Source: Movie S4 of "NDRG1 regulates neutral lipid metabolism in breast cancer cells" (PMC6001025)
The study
The authors silence or overexpress NDRG1 in a panel of human breast cancer cell lines and test effects on proliferation, survival, morphology and lipid handling.

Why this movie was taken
It belongs to a set of six live recordings of SKBR3 human breast cancer cells, three controls (Movies S1-S3, shRNA against GFP) and three NDRG1 knockdowns (Movies S4-S6). This one is a knockdown: cells transduced with lentivirus carrying an shRNA against NDRG1; which hairpin is not stated. Cells were plated in 6-well plates, left 24 h to attach, given fresh medium, then filmed in a warmed, humidified 5% CO2 chamber. Single-panel phase contrast, greyscale, no fluorescent marker. The methods give one image every 10 min for 48 h with autofocus on; the file has 413 frames, more than that predicts, so the exact time per frame is uncertain. No clock or scale bar is visible in the first and last frames.

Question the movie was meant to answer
What shape do the NDRG1 knockdown cells have over time, and how do they divide, compared with control cells?

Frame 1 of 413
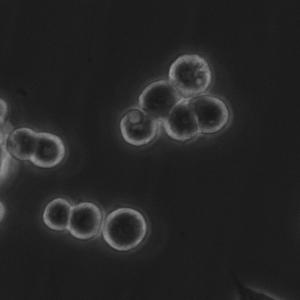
These are SKBR3 cells, a HER2-amplified human breast cancer line known to adhere loosely and to grow as a mix of rounded and spread cells. An attached cell normally spreads by pushing actin-driven protrusions outward and gripping the surface through integrins. It rounds up for mitosis, pinches into two daughters, then respreads. An shRNA here lowers NDRG1, a stress-responsive protein linked in other work to vesicle trafficking, lipid handling and growth control. The movie asks how its loss alters shape and division.

At the start, most cells are weakly spread despite a day or more on plastic: they are near-spherical, thick enough to carry a bright phase rim, and show no obvious protrusions. They sit in small groups, a cluster of five and a row of three, touching but not flattened together into a sheet. The joined pairs could be recent daughters or simply adhering neighbours; one frame cannot tell. One clustered cell holds a round, vacuole-like body or overlying bleb, and another looks granular. A thin, tapered cell at the field's edge shows that spreading is possible on this surface.

Rounding alone does not mean mitosis, since no condensed chromosomes are discernible, and attributing it to NDRG1 loss requires the control movies.

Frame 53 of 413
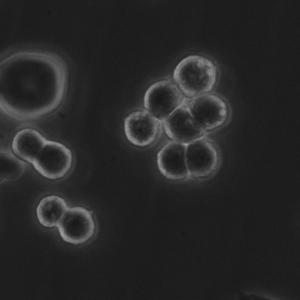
One cell divides here, and its daughters stay round and join their neighbours instead of spreading. The largest sphere in the row of three comes loose, drifts as a smooth, bright sphere, which suits the weak grip of a mitotic cell, and settles against the five-cell cluster by frame 20. It stays spherical until frame 23. One frame later, nominally 10 minutes, it is ragged, and granular, blebbing material lies across the cluster's centre. By frame 28 two elongated cells stand beside the cluster, and about an hour later both are round. The cluster thus goes from five to seven while the row falls to two. The furrow fell between frames, but the loose cell was followed to the spot. The blebbing resolves without a corpse, so it probably marks late division, with one daughter briefly lying over its neighbours.

The pair then presses together along a straight interface by frame 53, so adhesion between cells seems to outcompete adhesion to plastic. Its molecules are not reported here; in other work SKBR3 cells lack both E- and N-cadherin (PMC12729668), so another adhesion system is likely. The two other doublets persist unspread. The vacuole-like body vanishes, consistent with a transient bleb or vacuole. A very large, defocused cell has entered the field, possibly polyploid.

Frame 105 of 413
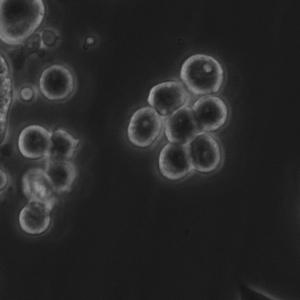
The larger partner of each two-cell group divides, while its smaller neighbour stays round. In both, the large cell first becomes nearly spherical, as expected when cortical actomyosin tension rises in mitosis. In the lower doublet a bar, probably the metaphase plate, crosses the sphere around frame 92. At frame 95 the cell is pinched, with two parallel bands that are probably separated chromosome sets, and by frame 96 two tapered daughters are drawing apart. The upper doublet repeats this sequence about 30 nominal minutes later, with paired bands at frame 98. The daughters become thin, stretched and dim for roughly an hour, so they briefly respread. They do not stay spread: the groups collapse into one clump, where overlap obscures the count and one blurred, granular body could be stacked or injured cells.

The giant cell is briefly notched, then blebs, sheds vesicles around frames 66 to 72 and rounds up again, suggesting a failed division attempt or a passing cortical crisis. Smaller round cells come into view beside it, one of which was probably at the edge already.

The seven-cell cluster gains no cells, though its newest pair loses its flat interface. Its outermost cell's bright granules give way to one sphere, perhaps a vacuole or merged lipid droplets; phase contrast cannot distinguish these.

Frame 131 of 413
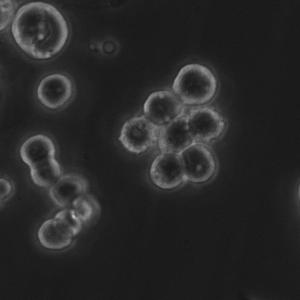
The crowded left-hand group is sorting itself into a chain of six round cells, without lasting spreading. Its blurred, granular body resolves into smooth-rimmed cells, so stacking now explains it better than the injury I suggested earlier. Six also fits two doublets that each gained one cell. The upper pair's ragged partner retracts its edge and becomes smooth while staying broadly joined to its larger neighbour, suggesting that cortical tension and cell-cell adhesion again prevail over grip on plastic. This waist persists rather than steadily narrowing, so it probably marks adhesion, not a cleavage furrow. Lower down, cells later overlap again, obscuring their boundaries.

A large granular cell at the field's edge behaves differently: its bright rim dims between about frames 112 and 118 and it turns flat before leaving view, so some cells here can probably spread.

The seven-cell cluster gains no members. Its outermost cell loses the bright sphere, which was therefore not lasting, although movement out of focus is possible. Two others end with short spikes or blebs, perhaps renewed cortical activity. The giant cell, now more fully in view, stays rounded and intact; its size is compatible with polyploidy but does not establish it.

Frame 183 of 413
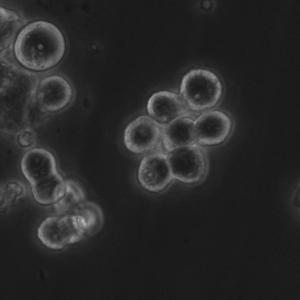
The rounded cells keep reshaping their cortex and contacts without adding members, while a much flatter cell extends in beside them. A broad, thin, granular sheet spreads in from the field's edge and by about frame 170 reaches the solitary round cell, whose rim blurs on that side. It is probably one very large spread cell, though several flattened cells would look similar. At least some cells in this knockdown culture can therefore spread, so the persistent rounding is not universal.

The seven-cell cluster stays at seven. Its outermost cell lengthens and rerounds, while others become ragged and then smooth again, as expected from reversible cortical blebbing. The left cell of its lower pair gains a granular inclusion from about frame 160, perhaps vacuoles or engulfed material. The upper doublet's waist persists over several hours, further favouring adhesion over an active furrow, although stalled cytokinesis remains possible. Below it, the chain folds and cell outlines cross, indicating stacking.

The giant cell stays round without dividing. A granular, irregular body now lies where a smooth cell sat at the field's edge, possibly an injured cell.

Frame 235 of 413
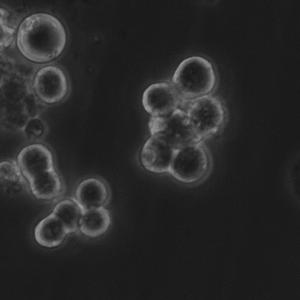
The knockdown cells rearrange through their contacts with each other, with no clear division. The lower stack unfolds, first into a row of three apparent cells with an unusually bright, granular middle one, then into four smooth, rounded cells. Four plus the upper doublet restores the earlier count of six, so a hidden cell dropping back onto the plastic explains this better than a new daughter. Weak grip on the plastic and persistent cell-cell adhesion probably permit such tumbling.

The seven-cell cluster appears to lose a member. Around frames 222 to 228 its outermost left cell is drawn in against the central cell, and within about another hour the line between them is gone. The two now form one broad, granular, ragged body with a bright crescent on its outer side, leaving six distinguishable outlines. No corpse is left. One cell may have climbed onto the other, been engulfed alive (entosis), or fused with it; phase contrast cannot separate these. Entosis usually relies on cadherins (PMC12524069), which makes it less expected in this line.

The upper doublet keeps its waist, strengthening the case for adhesion, and the giant cell again does not divide. The flat sheet stays spread beside rounded neighbours, so the two shapes coexist.

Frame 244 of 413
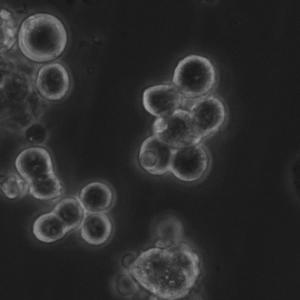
A large cell pair drifts in from below and loses the boundary between its two halves, which suggests failed cytokinesis. At first two big spheres meet at a narrow neck, with blebs on their outer sides, as expected late in division when the contractile ring has pinched in and polar cortex is releasing pressure. The neck then widens into a broad bridge at frame 241, a large clear bleb balloons from one half, and by frame 243 one granular, ragged mass remains, surrounded by blebs and out-of-focus vesicles. If the furrow regressed, the result would be a binucleate, tetraploid cell, a plausible route to giant cells like the one above. However, no nuclei are resolved and ingression happened out of view, so fusion or tight overlap of neighbours remains possible, and the blebbing could mark early death.

In the cluster, the broad central body becomes rounder but keeps the bright crescent on the side where the outer cell was, so overlap, engulfment and fusion all remain possible there. The lower-left cell's round inclusion sharpens, probably a vacuole or an engulfed body. The other groups show no division.

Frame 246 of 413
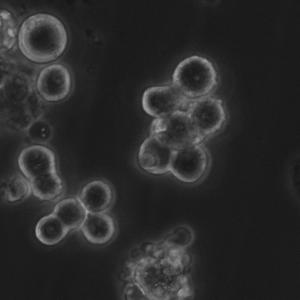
The cortex of the large merged cell is losing its hold on the membrane over most of the surface. In two frames, nominally about 20 minutes, its ragged but still continuous outline gives way to a heap of blebs and granules around a darker core, and a pale, thin-walled bubble stands out at its upper edge. That bubble is probably the large bleb of a few frames earlier, now with less dense contents.

Two readings are open. After a failed division, an overcontracting or poorly attached cortex can bleb violently and then be repaired. In apoptosis, caspase cleavage of ROCK1 makes an active fragment that drives actomyosin contraction and blebbing (PMC11139034), which would look much the same at this moment. Nothing seen decides between them: no nuclear fragmentation or loss of membrane integrity is visible, and cells in this movie have blebbed and recovered before.

The neighbouring groups keep their members and contacts, so the collapse is local to this cell rather than a sudden culture-wide stress.

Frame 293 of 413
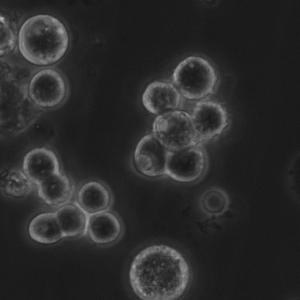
The large merged cell recovers from its blebbing instead of dying. Within about four frames, nominally 40 minutes, it has pulled most of its blebs into one continuous outline. It becomes ragged again around frame 266, tapering toward the pale bubble, and by frame 277 settles into a granular sphere that holds to the end of this interval. Probably actin and myosin reassembled beneath the detached membrane and retracted the blebs. The bubble separates and stays behind near some debris, suggesting a shed bleb or cell fragment. With no re-division seen, failed cytokinesis yielding a binucleate giant cell gains support, but nuclei remain unresolved and fusion is still possible.

Elsewhere, the knockdown cells stay rounded, and none clearly divides. The lower four briefly loosen one contact and restore it, consistent with dynamic adhesion. The central cluster body rounds into a single sharp-rimmed outline, with the bright crescent still along one side. Only six members are distinguishable there, so the seventh is hidden over it, inside it or fused with it; the sharp rim argues against injury.

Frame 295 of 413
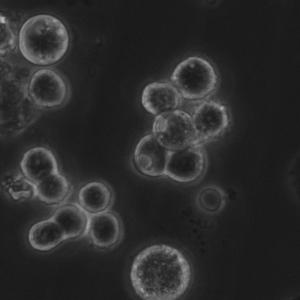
The rounded cells reposition around contacts that hold, with no division. In the lower group of four, the outermost cell swings downward around its neighbour over two frames, nominally about 20 minutes, while their broad interface persists. Such a pivot is what firm cell-cell adhesion and little grip on plastic would allow; whether active cortical tension or passive drift drives it cannot be told. The pair's waist does not narrow progressively, so a cleavage furrow is unlikely.

The granular body beside the upper doublet goes from a fuzzy mound to a crumpled, folded shape, and the doublet shifts slightly toward it. An injured cell or remnant collapsing while still attached would fit, but a live cell ruffling its membrane is possible.

The spiky cluster cell reshapes its surface projections, suggesting continued cortical activity. The large merged cell stays a stable granular sphere, further supporting its recovery.

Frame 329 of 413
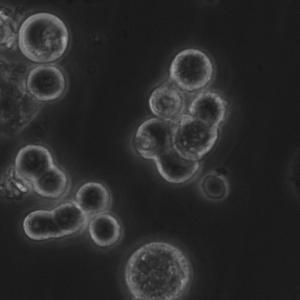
The cluster's six visible cells rearrange without dividing, as the enlarged central cell changes partners. It turns ragged around frame 312, regains a smoother outline within about six frames, nominally an hour, and by the end has moved away from its upper-left neighbour to overlap the right and lower cells. Reversible cortical activity combined with weak grip on plastic would allow this climbing, although neighbours may be pushing it.

The bright crescent along its side fades by about frame 320, leaving one evenly granular, larger cell. Since no seventh cell drops free, fusion or complete engulfment now fits better than simple stacking, though a cell lying on top cannot be excluded. A ring-like body comes and goes in the upper-left cell, and the lower-left cell keeps its inclusion. These are probably vacuoles or engulfed material; phase contrast cannot identify lipid.

The lower pair swings back and its waist becomes shallower, so the cells are pressing together rather than cleaving; their neighbour rounds and partly detaches. The upper giant cell gains an off-centre granular patch, perhaps regrouped organelles, but stays intact. The merged cell also stays whole, supporting its recovery, and widens by about a tenth, as slight flattening or swelling would do. The crumpled body beside the upper doublet keeps changing shape, so injury there remains unproven.

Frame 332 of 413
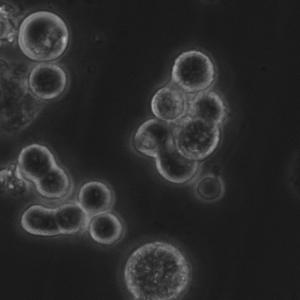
The lower pair pivots again without separating, which adds to the case for firm cell-cell adhesion over weak grip on plastic. Its outer cell tips downward through frame 331, then swings up by frame 332, a reversal suggesting a loose hinge rather than directed migration. A curved boundary now shows between the two cells and the waist stays broad, as expected of overlapping neighbours rather than a closing furrow.

In the cluster, the right-hand cell's spikes are sharp at frame 330 and soften within about 20 nominal minutes, while the central cell rounds up. This fits reversible cortical actomyosin activity. The upper-left cell's ring-like body blurs into diffuse granules, probably by moving out of focus.

The crumpled body beside the upper doublet turns from folds into granules, favouring a degenerating cell or remnant, though ruffling remains possible. No cell divides, and both giant cells stay intact.

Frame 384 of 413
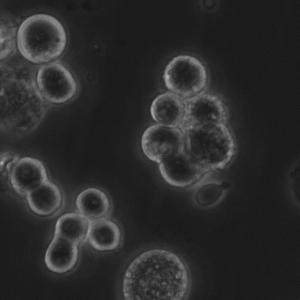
The rounded cells keep loosening and tightening their contacts, and none clearly divides over about 50 frames, nominally more than eight hours. The lower pair presses into a nearly straight-sided capsule against the upper doublet at frame 349. By frame 358 it has swung away with a narrower waist, and it ends hanging almost vertically. A waist that deepens and fills in reversibly points to shifting adhesion rather than a furrow. The upper doublet's long-stable waist narrows only by frame 384, probably as its contact relaxes, though late separation of sister cells is possible.

The cluster keeps six visible cells. Its central cell shifts outward and ends broad and ragged. It is now clearly the largest member, roughly a quarter or more wider than before the outer cell vanished, which fits two cells' worth of volume but could include flattening. The lower-left cell's inclusion grows irregular and spreads inward. The giant cell's granular patch fades, so its organelles either dispersed or moved out of focus. Its smaller neighbour becomes egg-shaped beside the flat sheet, through weak polarization or pushing.

The merged cell stays whole, but it widens a little further while its bright rim dims, so it is probably flattening slightly onto the plastic, which may be why its granules look more distinct. Survival gains further support.

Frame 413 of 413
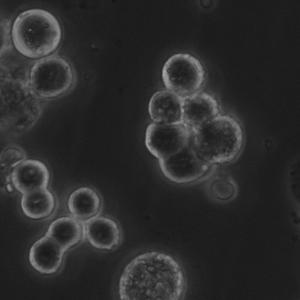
The knockdown cells end the movie as they have spent most of it, rounded, joined and not dividing, while their contacts keep changing. In the lower four, the right-hand cell loosens from the pair by frame 394, and the pair then swings back to press against it by frame 413. The pair's waist fills in and deepens again, as adhesion would allow and a furrow would not. The upper doublet tilts but stays joined, so late sister separation gains no support.

The cluster keeps six visible cells and tightens: straight boundaries form between its left-hand members, suggesting stronger adhesion, and the large granular cell's outline becomes somewhat smoother. The lower-left cell's long-lived inclusion disappears between about frames 386 and 395, so it was digested, expelled or moved out of focus. The egg-shaped cell rerounds, so its polarization was transient; it ends wider with a dimmer rim, perhaps beginning to flatten. The merged cell remains intact. Beside the upper doublet, a pale, thin-walled bubble joins the bright folds, favouring a degenerating cell.

All three completed divisions came in the first quarter. Slowed cycling is possible, but linking this or the rounding to NDRG1 loss requires the controls.

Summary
SKBR3 cells balance grip on plastic, adhesion to neighbours and cortical actomyosin tension. Here the last two usually seem to prevail: most cells stay rounded and joined while pivoting, stacking and reversibly blebbing. Times are nominal, at 10 min per frame; if the film spans 48 h, they shrink by about 30%.

Three divisions are complete by about frame 100 (16–17 h). A loose round cell reaches the five-cell cluster at frame 20 and divides at frames 24–28. The larger cell of each left-hand doublet then divides at frames 95–98, with probable metaphase and anaphase figures visible. The daughters spread briefly at most. A flat sheet seen by frame 170 shows that some cells can spread. Around frames 222–234 (37–39 h) one cluster cell's outline merges into its neighbour's, and six members remain to the end. At frames 238–243 a large pair loses its boundary. The merged mass blebs violently, regains a continuous outline by frame 250 and is a granular sphere by frame 277 (46 h), later widening slightly. No clear division follows the early three.

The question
Most knockdown cells are rounded, smooth or transiently ragged, and grouped (frames 1, 131, 329, 413), with spreading limited to exceptions such as the flat sheet (frames 183, 246). Completed divisions follow the usual sequence of rounding, plate, pinching and two daughters (frames 92–100), but the daughters reround and stay attached. One large pair probably fails cytokinesis (frames 238–277).

The control movies look different. In S1–S3 most cells lie flat with visible nuclei. In S1, cells round up to divide, around frames 180, 205 and 260 for example, and daughters begin to flatten within about five to ten frames. Control S2 also has many rounded cells for a while, but most have respread by frame 250. Knockdowns S5 and S6 resemble this movie, with mostly round, clumped cells and very large cells in S5, though some cells flatten in both. Persistent rounding therefore goes with the knockdown in these six fields. That is an association in few, selected fields; it does not show that NDRG1 loss is the direct cause, and division rates were not compared.

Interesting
1. The merged giant survives dramatic blebbing (frames 238–277) and then widens by about a fifth by frame 358 while its rim dims. Failed cytokinesis with cortical repair and slight flattening fits best. I am confident of the recovery by shape, moderately of failed cytokinesis. Live H2B and membrane reporters, with a caspase dye, would separate failure, fusion and death.

2. A second merger may occur in the cluster: an outer cell's boundary with the central cell vanishes (frames 222–234), a bright crescent fades by about frame 320, and a larger granular cell remains. Fusion, engulfment or lasting overlap are possible. Entosis usually uses cadherins (PMC12524069), yet SKBR3 lacks E- and N-cadherin in other work (PMC12729668). My confidence in any one mechanism is low. Two-colour co-culture with membrane reporters and z-stacks would decide; the same test would identify the inclusion held by the lower-left cell from about frame 160 to 386.

3. The solitary cell below the upper giant looks about a tenth wider by frame 329 and a fifth wider at the end than at frame 131, without a seen division. It could be growing with its cycle delayed, or flattening, since its rim dims at the end. Confidence is low. Volume imaging with a FUCCI reporter, in knockdown, control and NDRG1-rescued cells, would test this.

